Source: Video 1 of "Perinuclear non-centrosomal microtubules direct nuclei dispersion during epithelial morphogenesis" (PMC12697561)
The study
The authors film living Drosophila embryos around germband extension, when cells of the epithelial sheet change shape and intercalate to lengthen the tissue. They ask how microtubule networks are organised in these cells, and how this relates to the position of the nuclei, in control embryos and after knockdown of microtubule-associated proteins.

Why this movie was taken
It is the basic description of microtubules in control embryos, with no knockdown. Microtubules are marked with Jupiter:GFP (a microtubule-binding protein; shown in greyscale, brighter means more signal). Nuclei, centrosomes and cell membranes have no marker of their own here. Single panel, maximum-intensity projection of confocal z-slices (depth of this projection not stated). 221 frames, 15 s apart, about 55 min. The printed clock runs from -30:00 to 25:00; it is labelled "s" but the frame interval shows it is minutes:seconds. Zero is probably the onset of germband extension (not stated for this movie). Scale bar 10 µm.

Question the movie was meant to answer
How are microtubules arranged in these epithelial cells, and does their arrangement or brightness change over time before and during germband extension?

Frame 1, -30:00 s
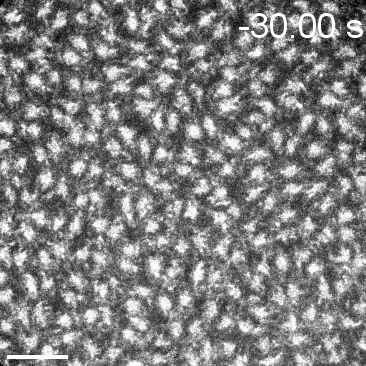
The epithelium of the early *Drosophila* embryo forms when membrane grows down between the nuclei of a syncytium and partitions them into one layer of tall, narrow cells. From other work, centrosomes stay close to the nucleus in this tissue, often in a notch on its apical side, and microtubules help to set nuclear depth (PMC11450824). Microtubules are thought to run beneath the apical surface and basally around the nucleus like an inverted basket, and they need not all start at centrosomes. During germband extension the cells exchange neighbours, so this scaffold must be kept or rebuilt while cells change shape.

Thirty minutes before time zero, the microtubules are concentrated in foci about 2–3 µm wide, with short, ragged extensions and a dimmer haze between them. Many lie in close pairs, and they number about three for each 6 µm cell territory, so they probably include the two centrosomes of each cell, in late cellularization if zero is extension onset. In the study's Patronin-knockdown embryo at the same clock time, about two smaller, rounder foci per cell remain and the ragged extensions are largely gone. The control foci are therefore probably centrosomal asters plus Patronin-dependent, noncentrosomal microtubules, though that is one embryo and the depth may differ. No mitotic spindles are evident, which fits interphase.

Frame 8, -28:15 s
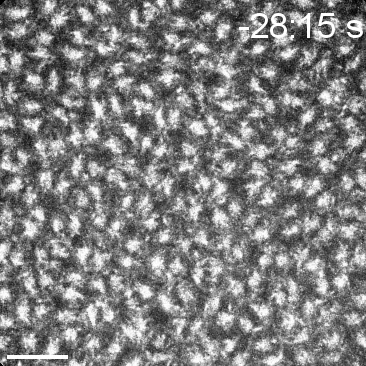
The cells hold their microtubule arrays in place while the outline of each array keeps changing. Most foci can be followed for the whole 1 min 45 s, and they stay beside the same neighbours and often keep their close partner. This fits microtubules anchored at lasting organising centres, probably the paired centrosomes, although stable bundles seen end-on would persist too.

The ragged edges differ from one time point to the next: a focus may look compact, then elongated or splayed, without a consistent direction. Microtubules growing and shrinking around a fixed anchor could do this, since in other cells individual microtubules turn over within tens of seconds to minutes. Jupiter marks the whole lattice rather than growing ends, so noise and slight focus shifts could contribute.

The cells show no lasting gain or loss of Jupiter signal, no spindles and no clear neighbour exchange, so the array is at a dynamic steady state over this short interval.

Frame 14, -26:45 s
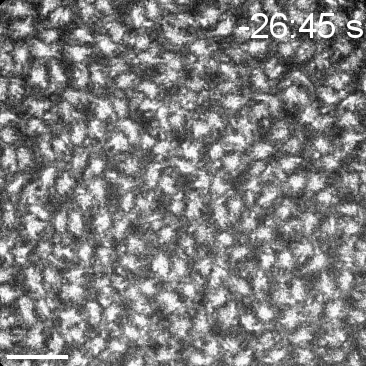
The cells keep their microtubule arrays in the same neighbourhood pattern for another 90 s, so the steady state continues. The arrays move together by well under 1 µm, too little to separate tissue movement from stage drift, and no neighbour exchange or spindle appears.

Some arrays sit as clear pairs that keep a spacing of about 3 µm while each partner's outline changes. This fits two centrosomes held over one nucleus, since independent bundles would have less reason to keep a constant distance, but without a membrane marker the pairing within one cell remains a guess.

Reshaping is local and unsynchronised: one elongated array becomes rounder within about 45 s, while another takes on a curved outline that lasts about a minute. Each centre is probably exchanging microtubules on its own, although tilting of bundles in the projection could look similar. Jupiter signal shows no sustained tissue-wide rise or fall, so there is no sign yet of a shift in total microtubule content.

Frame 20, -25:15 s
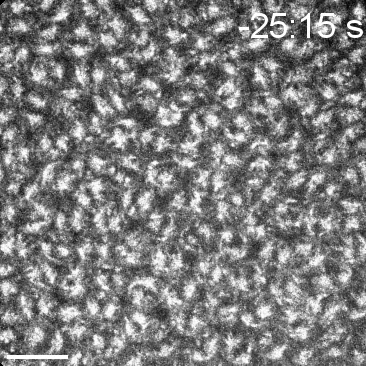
Some cells now spread their microtubules into curved arrays around a dim centre, while most keep compact foci in the same neighbourhood. Two such rings, each about 4 µm across, take shape from about -26:00 and can still be recognised 45 s later, so they outlast the frame-to-frame flicker. Elsewhere, a thin arc about 4 µm wide has formed beside a focus by the end.

The dim centre is probably a region that excludes microtubules. In cells of this stage the nucleus does so, and the ring size would suit microtubules bending over or around its apical end. Growing microtubules that curve when they meet the cell cortex could also make arcs, and neighbouring foci could form a ring by chance in projection. Because only scattered cells change, a uniform focus shift is an unlikely cause, though local tilt remains possible.

Jupiter shows no sustained tissue-wide change, so the cells are probably redistributing microtubules rather than adding many. No spindles or clear neighbour exchanges appear.

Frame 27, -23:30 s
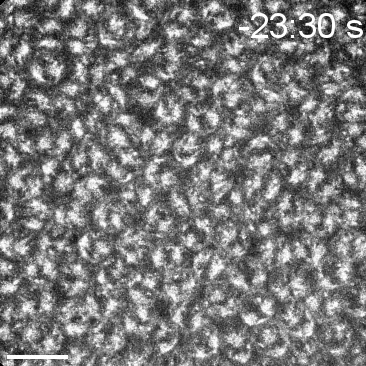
The cells keep reshaping their microtubule arrays into rings and crescents, but individual shapes last only about a minute or less while the foci beneath them persist. The thin arc seen at -25:15 is no longer recognisable by -24:00, although foci remain at its site. One close pair is bridged into a ring about 4 µm across at -24:30, then reopens into two foci at roughly the original spacing. Another pair gains a crescent along one side that lasts from about -24:00 to -23:30.

Because the ring opened back into its pair, some rings are probably two asters of one cell transiently linked by curved microtubules, perhaps bending over the nuclear apex. This strengthens the one-cell pairing idea, though cell borders remain unmarked and tilt could add to the effect. Curved outlines now appear at several sites, but whether they are becoming more common is uncertain. Jupiter shows no clear tissue-wide change, and the neighbourhood pattern holds without spindles or clear intercalation.

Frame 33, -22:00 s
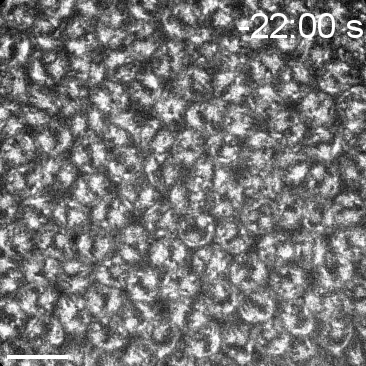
The cells are arranging more of their microtubules as rings and cups around dim centres, with foci still on the rims. By -22:00 one cell-sized territory has a nearly closed ring about 5 µm across where separate foci lay at -23:30, and several neighbouring arrays carry curved rims of similar size. This is about the width of a nucleus or a narrow cell at this stage, so the microtubules probably curve from the paired asters over the nuclear shoulder, as the upper part of the basket, or run along the cortex.

Some shapes are more durable than I wrote at -23:30: at least two cups remain recognisable throughout these 90 s, while another ring lasts over a minute and then blurs. Curved bundles may therefore persist while their microtubules turn over.

Several cups in one region are brighter on the same side, so tissue tilt or a slightly deeper view could contribute. Jupiter shows no clear overall gain, which favours redistribution, and no spindles or intercalation appear.

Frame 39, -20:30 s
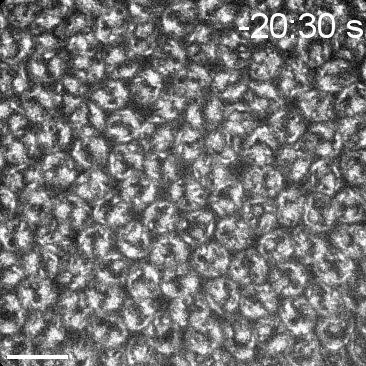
The cells now show basket-like microtubule arrays across much of the epithelium, rather than at scattered sites. Several neighbours that held mainly separate foci at -21:45 gain curved outlines between about -21:30 and -21:00. Some of these remain recognisable at -20:30 as rings or cups 5–6 µm across, with bright foci on or inside their rims. With darker gaps between them, the arrays increasingly read as one per cell, supporting the idea that paired foci belong to a single cell.

The microtubules probably run from apical asters around the nuclear shoulder, which would leave the centre dim. The cells could be building out these baskets, or their nuclei could be rising into the imaged layer.

The spread across neighbours within about 45 s makes a small depth change more plausible than I allowed at -25:15, especially as rings were already clearer on one side of the tissue. Jupiter shows no clear overall gain to indicate net assembly, and the cells show no spindles or clear neighbour exchange.

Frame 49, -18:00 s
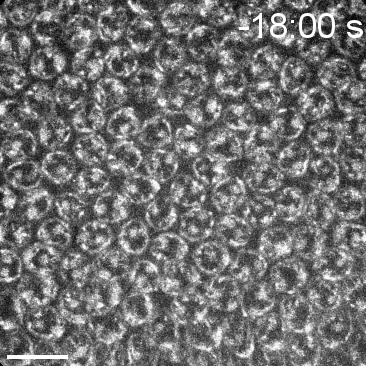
The cells now nearly all show a rounded microtubule basket, and many of the open cups seen at -20:30 have become almost complete rings 5–6 µm across. The change is gradual: cups are common by about -19:15, and thin, continuous rims are widespread from about -18:45. Many rings enclose two or more bright patches, which strengthens the idea that paired asters share one cell.

Narrow dark gaps separate many neighbouring rims, so the microtubules probably run around the nuclear shoulder rather than directly along the cortex. In the study's Patronin-knockdown embryo at this clock time, paired compact foci persist beside dim interiors but the thick ragged rims are missing, so much of the cage is probably noncentrosomal microtubules held by Patronin and not simply aster arms. Such a cage could hold or push the nucleus.

The region that lagged at -20:30 has caught up, while on the opposite side some rims are becoming hazier. That sequence would suit a tilted tissue shifting relative to the imaged layer, alongside or instead of real basket growth. Jupiter has declined slowly, by about 4% since -20:30 and 12% since -30:00, so the rings appear without net gain in signal; bleaching, depth or net loss could each explain the fall. No spindles or clear neighbour exchanges appear.

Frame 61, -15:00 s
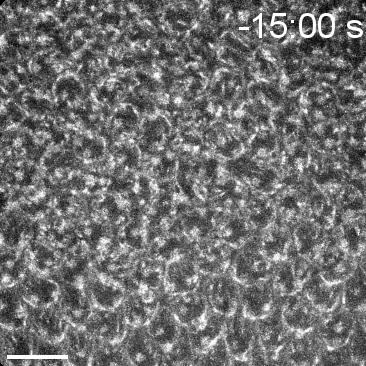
The cells lose the neat one-basket-per-cell pattern over these three minutes, and their microtubules now form a hazier mesh of short pieces and foci. The change is gradual: rims break up between about -17:30 and -16:30, and from -16:00 few complete rings remain as the dark gaps between neighbours fill with diffuse Jupiter signal. Microtubules may be spreading from the perinuclear rim into the surrounding cytoplasm, or the nuclei may be moving out of the imaged layer, leaving mostly subapical microtubules in view.

Rows near one edge of the tissue keep open cups 5–6 µm across, mostly on their outer side, while some arcs toward the opposite edge face the other way. A curved embryo surface cut at different nuclear levels would give this pattern, so I would replace the simple tilt proposed at -18:00 with curvature plus a depth change.

The rings' short life as a visible pattern weakens the case for progressive cage building. Jupiter shows no clear overall gain, and no spindles appear; the blurred cell territories make neighbour exchange impossible to judge.

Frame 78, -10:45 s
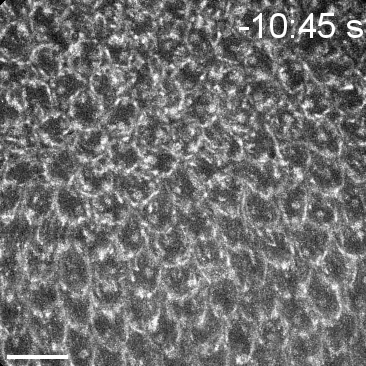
The cells now carry most of their microtubules around their periphery, enclosing dim interiors about 5–6 µm wide, so one-cell territories have returned across much of the tissue. The change advances row by row from the edge that kept its cups at -15:00: neighbouring rows show cups by about -13:00, and the central mesh opens into outlines between -12:15 and -10:45. The far side remains more patchy.

Many neighbours now appear to share a rim, unlike the separated rings at -18:00. The microtubules are therefore probably bundles squeezed between nucleus and lateral cortex, the sides of the basket. Some cells keep a small focus inside the dim area, possibly a centrosomal aster above the nucleus.

An advancing front suits a curved tissue being imaged progressively deeper, or nuclei rising in sequence; unmarked nuclei leave this open. The mesh at -15:00 now looks like a passing phase rather than lasting loss of the baskets. Jupiter shows no clear overall gain, and I see no spindles or definite neighbour exchange.

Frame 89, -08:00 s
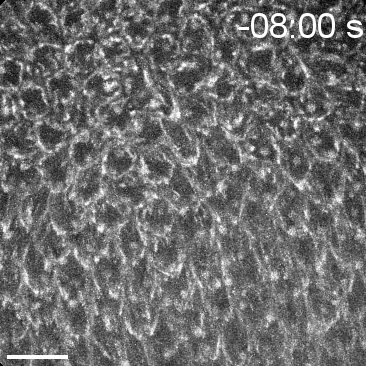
The cells near the edge where the front began now show microtubules as long, roughly parallel bundles along their flanks, while cells on the opposite side gain the rimmed, dim interiors that their neighbours already had. The shift is gradual: cups near the leading edge lengthen into U and V shapes from about -09:45, and by -08:00 many have straight sides about 6–8 µm long. Some bright patches remain inside or at the ends of these outlines.

These are probably the basally directed bundles of the basket, seen side-on where the embryo surface curves away and the cells lie oblique to the view. This supports the curvature-plus-depth explanation. The cells could also be stretching in the plane: ventral furrow formation is known to pull on lateral cells shortly before germband extension, but without membrane or axis labels I cannot separate the two.

Cells followed across the middle shift only about 1 µm and keep their neighbours. Jupiter shows no clear overall gain, and no spindles appear.

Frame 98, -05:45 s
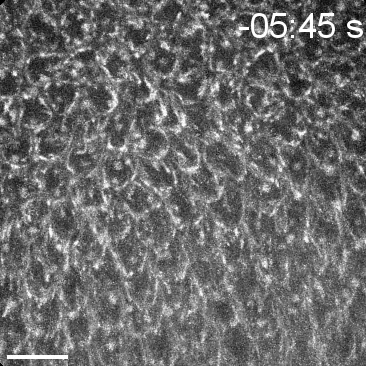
The cells continue along the same sequence: those on the far, patchier side are still moving microtubules from foci into rims, while flank bundles near the leading edge become fainter and hazier. In one cell, a cluster of bright foci beside a small dim area is replaced by a smooth crescent about 3 µm long. The change runs from about -07:30 to -06:30, and the crescent then persists to -05:45. Microtubules there are probably bundling along one side of the nucleus, or a wider level of the nucleus is coming into view; the steady replacement of foci by rims across the tissue favours the second.

Several rimmed cells hold a small focus inside the dim area. It could be a centrosomal aster overlying the nucleus in projection, as suggested at -10:45, but centrosomes are unmarked.

Many cells shift together by 1–2 µm toward the leading edge, a little more than before, so tissue flow may be starting, although stage drift is possible. Neighbour exchange is not evident, nor are spindles or a clear gain in Jupiter.

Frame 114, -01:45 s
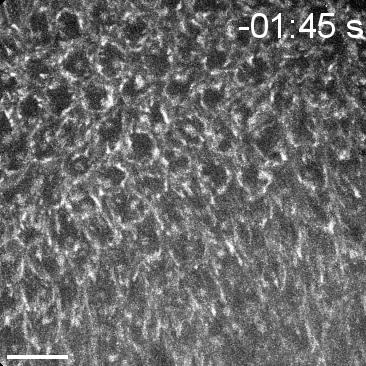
The cells keep the same graded arrangement while the boundary between its two forms moves toward the far side. Cells there now hold clearer dim interiors, many only about 4 µm wide, with Jupiter gathered in patchy rims. Nearer the leading edge, cup-shaped arrays give way to hazy flank bundles, and this zone reaches rows that had rounded outlines at -05:45. This continues to favour progressively deeper imaging of a curved epithelium, with the dim areas probably nuclei; real nuclear movement or in-plane stretching remains possible.

Between the two forms, cells show oblique, roughly parallel strands at about -04:30 to -03:45, and smaller rimmed interiors appear there by -03:00. The strands could be tilted lateral bundles, or microtubules briefly aligned as cells deform.

The tissue does move and shear in this interval. Most cells continue 1–3 µm toward the leading edge, and from about -04:30 they also slip sideways, by 2–3 µm in the far and middle rows of one flank but under 1 µm near the leading edge. Rows sliding past one another cannot be simple stage drift, although rolling of a curved embryo could contribute. Many outlines change too much to judge neighbour exchange. Jupiter shows no clear overall gain, and no spindles appear.

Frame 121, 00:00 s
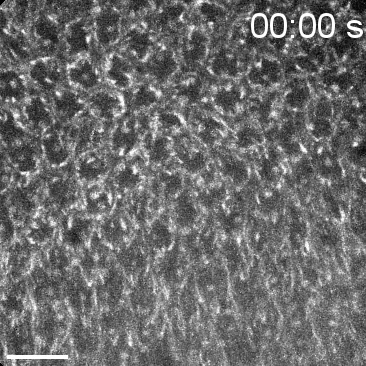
The cells swing back sideways: most arrays shift by about 2–3 µm in 1 min 45 s, at roughly right angles to the flank bundles and opposite to the sideways slip that preceded it. The shift is larger in the far and middle rows, at about 2–2.6 µm, than among bundles near the leading edge, at about 1.2 µm, so uniform stage drift cannot explain it. Because the movement reverses an earlier one, it looks more like the sheet rocking or rolling under pulls from elsewhere in the embryo than like the start of a steady flow, and it gives no clear sign of extension at the time marked zero.

The cells carry their microtubules with them. One thick bundle, about 2 µm long, stays against the same side of its small dim area throughout, and a neighbouring cell keeps a bright one-sided rim. Such bundles can outlast the finer mesh, where oblique strands come and go and one clear oval interior blurs by 00:00.

The graded arrangement persists, but its boundary has not clearly advanced, so the progressive deepening proposed at -01:45 may have paused. Jupiter shows no clear overall gain, and no neighbour exchange or spindle is evident.

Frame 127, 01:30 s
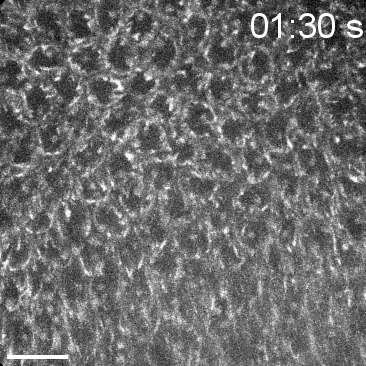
The epithelium is now moving in different directions in different places, so the cells are deforming as a sheet and not just drifting with the stage. Over 90 s, cells in the middle and on one side move about 2 µm toward the far rows. Cells on the other side move sideways by about 2 µm, with less movement toward the far rows. The sideways movement has reversed again since 00:00. Together these movements narrow the field by about 4% across the flank bundles and lengthen it by about 2% along them. In other embryos the invaginating mesoderm stretches the ectoderm from dorsal to ventral in the first minutes of extension (PMC11081494), and early extension itself also deforms the sheet; unmarked axes leave the cause open here.

The microtubules travel with their cells: the one-sided bright rim and the thick bundle followed earlier stay beside their dim interiors, so these bundles withstand the flow. Finer rims change within 15–30 s, probably through turnover and slight refocusing.

Some cells near the flank-bundle boundary regain clearer V-shaped cups, which again argues against steady deepening. Recognisable cells keep their neighbours, no spindles appear, and Jupiter shows no clear tissue-wide change.

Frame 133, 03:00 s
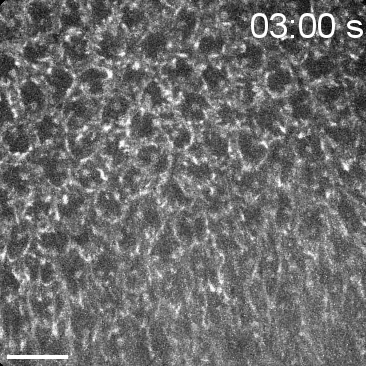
The epithelium keeps flowing toward the far rows, and over this interval most of it moves nearly as one piece. Over 90 s recognisable arrays travel about 2 µm that way and shift sideways by only 0.5–1 µm, in the same direction on both flanks. The sheet therefore narrows by no more than about 1%, within what curvature or rolling could produce, so the deformation seen by 01:30 has slowed. Stage drift or rolling of the whole embryo could contribute to such an even movement.

The microtubules are remodelled as they are carried. The thick bundle followed since 00:00 becomes a compact bright cluster from about 02:15 to 02:45, then looser by 03:00, but stays beside its dim interior. A nearby cell keeps a curved rim, probably around its nucleus, from about 02:00 onward. Local sites thus persist while the microtubules there rearrange.

Several V-shaped cups regained at 01:30 blur into flank strands again, so this boundary fluctuates, probably with small depth or tilt changes. Jupiter shows no clear overall gain, and I see no spindles or definite neighbour exchange.

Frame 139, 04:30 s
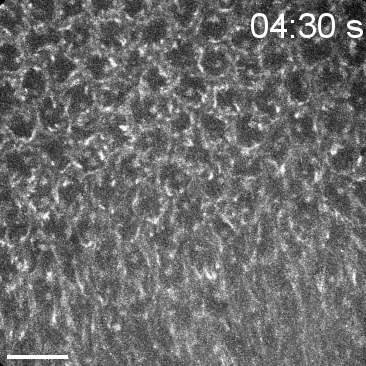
The epithelium keeps flowing toward the far rows, and its two flanks now approach each other slightly. Most recognisable arrays travel about 2–3 µm in 90 s; arrays on one flank also shift inward by about 1 µm, up to 1.5 µm in the middle rows, and those on the other by 0–0.5 µm. The sheet narrows by about 2–3% across the flow and lengthens by about 2% along it, so the cells probably stretch along the direction of the flank bundles. That could be a pull from neighbouring tissue, such as the mesoderm, which stretches the ectoderm at about this time in other embryos (PMC11081494), or convergence during extension; embryo curvature or rolling could also contribute.

The cells change microtubule arrangement while being carried. One keeps a bright patch on the same side of its dim interior from about 03:45, and this lengthens into a crescent by 04:30. A nearby hazy cell gains a rim at about 04:00 that becomes straight and angular by 04:30, perhaps where microtubules bundle along a flat lateral cortex. A small neighbour's rim fades and returns around the same interior, so turnover or slight refocusing still matters.

Flank strands remain hazy. Jupiter shows no clear overall gain, and no spindles or definite neighbour exchange appear.

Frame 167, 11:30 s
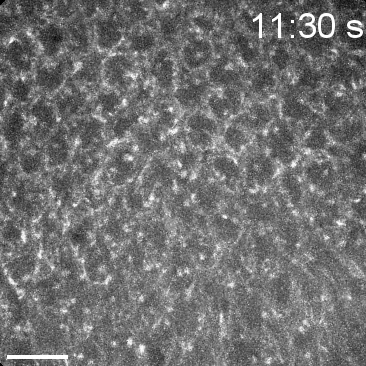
The epithelium reverses its flow in this interval. Cells drift on toward the far rows by about 2 µm until about 06:30, pause, and from about 07:00 turn toward the leading edge, reaching over 3 µm per minute and covering about 9 µm by 11:30, with 2–3 µm sideways as well. From about 10:30 they also begin to spread apart along the leading edge and close up toward it. This is probably the onset of convergent extension in this part of the sheet, although rolling of the embryo would add to the common movement.

The cells near the leading edge no longer show long flank bundles, and their microtubules appear mainly as scattered compact foci about 1 µm wide in a fine haze. Parallel strands still dominate there at 05:45; foci multiply from about 08:00, and only short strands remain by 11:30. The flow has brought in cells from farther back, so a single cell need not have lost its bundles; a view closer to the apical surface, or bundle loss, could also contribute. The foci are probably centrosomal asters or apical clusters.

Farther back, cells keep dim, probably nuclear interiors, some with a central focus, but many rims are patchier. Two large cups appear on one flank. Jupiter rises by about 5% overall, mainly as diffuse signal between the structures. No spindles are evident.

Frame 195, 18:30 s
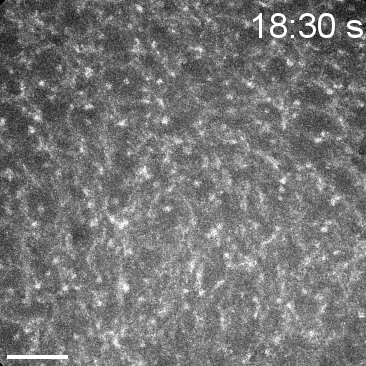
The epithelium now undergoes strong convergent extension: in seven minutes it stretches about 1.4-fold parallel to the leading edge and narrows to about three quarters toward it, keeping its area almost unchanged. The mid-field travels about 22 µm toward the leading edge and 12 µm sideways, faster on one flank, so many of the cells seen near that edge at 11:30 have left the field. Cell intercalation is the main known cause of such extension (PMC11081494), but without membranes I cannot see neighbours exchange here.

As they are carried, the cells largely lose their microtubule outlines. One cell followed from the far rows has a dim interior with a patchy rim at 11:30, still shows the dim interior at about 15:15, and blurs into haze by about 18:00. The far rows become patchy by about 15:00, and most cells show foci about 1 µm wide, probably centrosomal asters or subapical clusters. In other embryos nuclei leave their common level as cells intercalate, a dispersal that needs microtubules (PMC11450824), and this would remove rims from view; a shift in imaging depth or dismantling of perinuclear bundles would look similar.

Until about 15:00 some arrays line up in oblique tracks roughly 13–15 µm long that ride with the tissue, perhaps along stretched borders, though chance overlap is possible. Jupiter rises by a further 5%, as haze and not as brighter structures. No spindles are evident.

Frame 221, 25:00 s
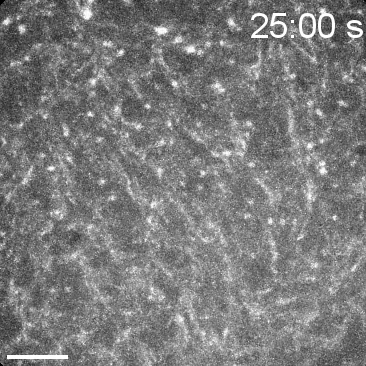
The epithelium keeps extending at much the same rate, stretching about another 1.4-fold parallel to the leading edge and narrowing to about 0.7 toward it. The flow now runs mainly along that edge, carrying the mid-field about 21 µm, while the far rows close in by about 13 µm and the rows at the edge hardly do. Most cells in view are therefore different from those seen at 18:30.

Their microtubules form two more distinct populations: sparse, compact foci 1–2 µm wide, and thin strands along the margins of dim areas. Larger outlines, some 6–8 µm across, appear near the leading edge by 20:45–21:45, and strands are widespread from 22:45 to 25:00. They are probably lateral bundles beside the cortex or a nucleus. Some foci form pairs about 2 µm apart, one within a dim area, which fits centrosomes. From about 22:00 unusually bright foci enter from the far edge, so cells there may have larger asters or lie at a different depth.

The larger areas could be cells widening or rounding before division, but the first lateral ectoderm divisions come about 32 minutes into extension in other embryos (PMC11081494) and I see no definite spindle; merged territories or depth are alternatives.

Over the movie, mean Jupiter falls by about 17% to around -02:00 and then recovers almost fully, but it returns as diffuse signal while the contrast of fine structures more than halves.

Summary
Each epithelial cell probably combines compact centrosomal foci with a basket of microtubules around the nucleus. This scaffold could position the nucleus and carry transport while its microtubules turn over. At -30:00 Jupiter marks dense foci 2–3 µm wide, many in pairs. Rings and cups 5–6 µm across spread from about -22:00 and are nearly universal at -18:00. They blur into a mesh by -15:00, then return row by row as rims around dim, probably nuclear, interiors. By -08:00 one side of the sheet shows long flank bundles, probably the basket's sides seen obliquely. In the study's Patronin and CLASP knockdown movies the paired foci persist and these thicker rims, mesh and bundles are largely missing, so much of the basket is probably noncentrosomal.

The sheet shears back and forth just before 00:00, then by 04:30 moves toward the far rows and narrows by about 7% across the flank bundles; cells carry persistent local bundles with them. From about 07:00 the flow reverses, and from about 10:30 to 25:00 the tissue extends strongly, about twofold parallel to the leading edge, while it narrows to about half. Over this period outlines give way to small foci, and by 25:00 sparse foci coexist with strands beside larger dim areas. The cells in view are being replaced by flow, and curvature and depth also shape this sequence, alongside real remodelling.

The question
Partly answered. The cells most likely hold apical centrosomal foci together with perinuclear or lateral, largely noncentrosomal bundles: foci are clearest at -30:00, rings enclosing foci at -18:00, and rims and flank bundles at -08:00 and 01:30. The arrangement changes before and during extension, ending as sparse foci and strands at 25:00.

Brightness also changes. Mean Jupiter falls by about 17% from -30:00 to about -02:00, then recovers to within about 3% of its starting value by 25:00. The recovery is in the haze: the contrast of fine structures falls by more than half and does not return. Fewer bundled microtubules, unbound Jupiter, bleaching, saturation at the start, or depth could each contribute. Without nuclear or membrane markers, or separate z-slices, the movie cannot separate rebuilding from nuclear movement or a shifting view.

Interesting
1. The cells lose their perinuclear outlines over the same minutes in which the tissue extends (about 10:30–18:30), and a followed cell blurs as it travels. Nuclei may be leaving their common level, as in other extending embryos, where this needs microtubules (PMC11450824), or the cage may be dismantled. Moderate confidence in the timing, low in cause. Test: full z-stacks with nuclear and membrane markers, comparing cage and nuclear depth cell by cell, in control and Patronin-knockdown embryos.

2. Some cells keep a thick bundle or bright rim on one side of the dim interior while the tissue flows (00:00–04:30), and oblique tracks roughly 13–15 µm long ride with the tissue between 11:30 and 15:00. These could mark stable anchoring sites, an off-centre nucleus, or bundles aligned along stretched borders. Low confidence in cause, because overlap in projection could mimic the tracks. Test: single slices with membrane and centrosome markers, photobleaching of the bundle, and laser cuts that release tension.

3. By 25:00 some dim areas reach 6–8 µm or more, paired foci lie about 2 µm apart, and unusually bright foci enter from the far edge. Some cells could be preparing for division, although no spindle is evident and lateral ectoderm divisions usually start later, about 32 minutes into extension (PMC11081494). Low confidence; merged territories or depth changes could explain it. Test: film longer with histone and centrosome markers, and repeat in *string* mutants, which block these divisions.

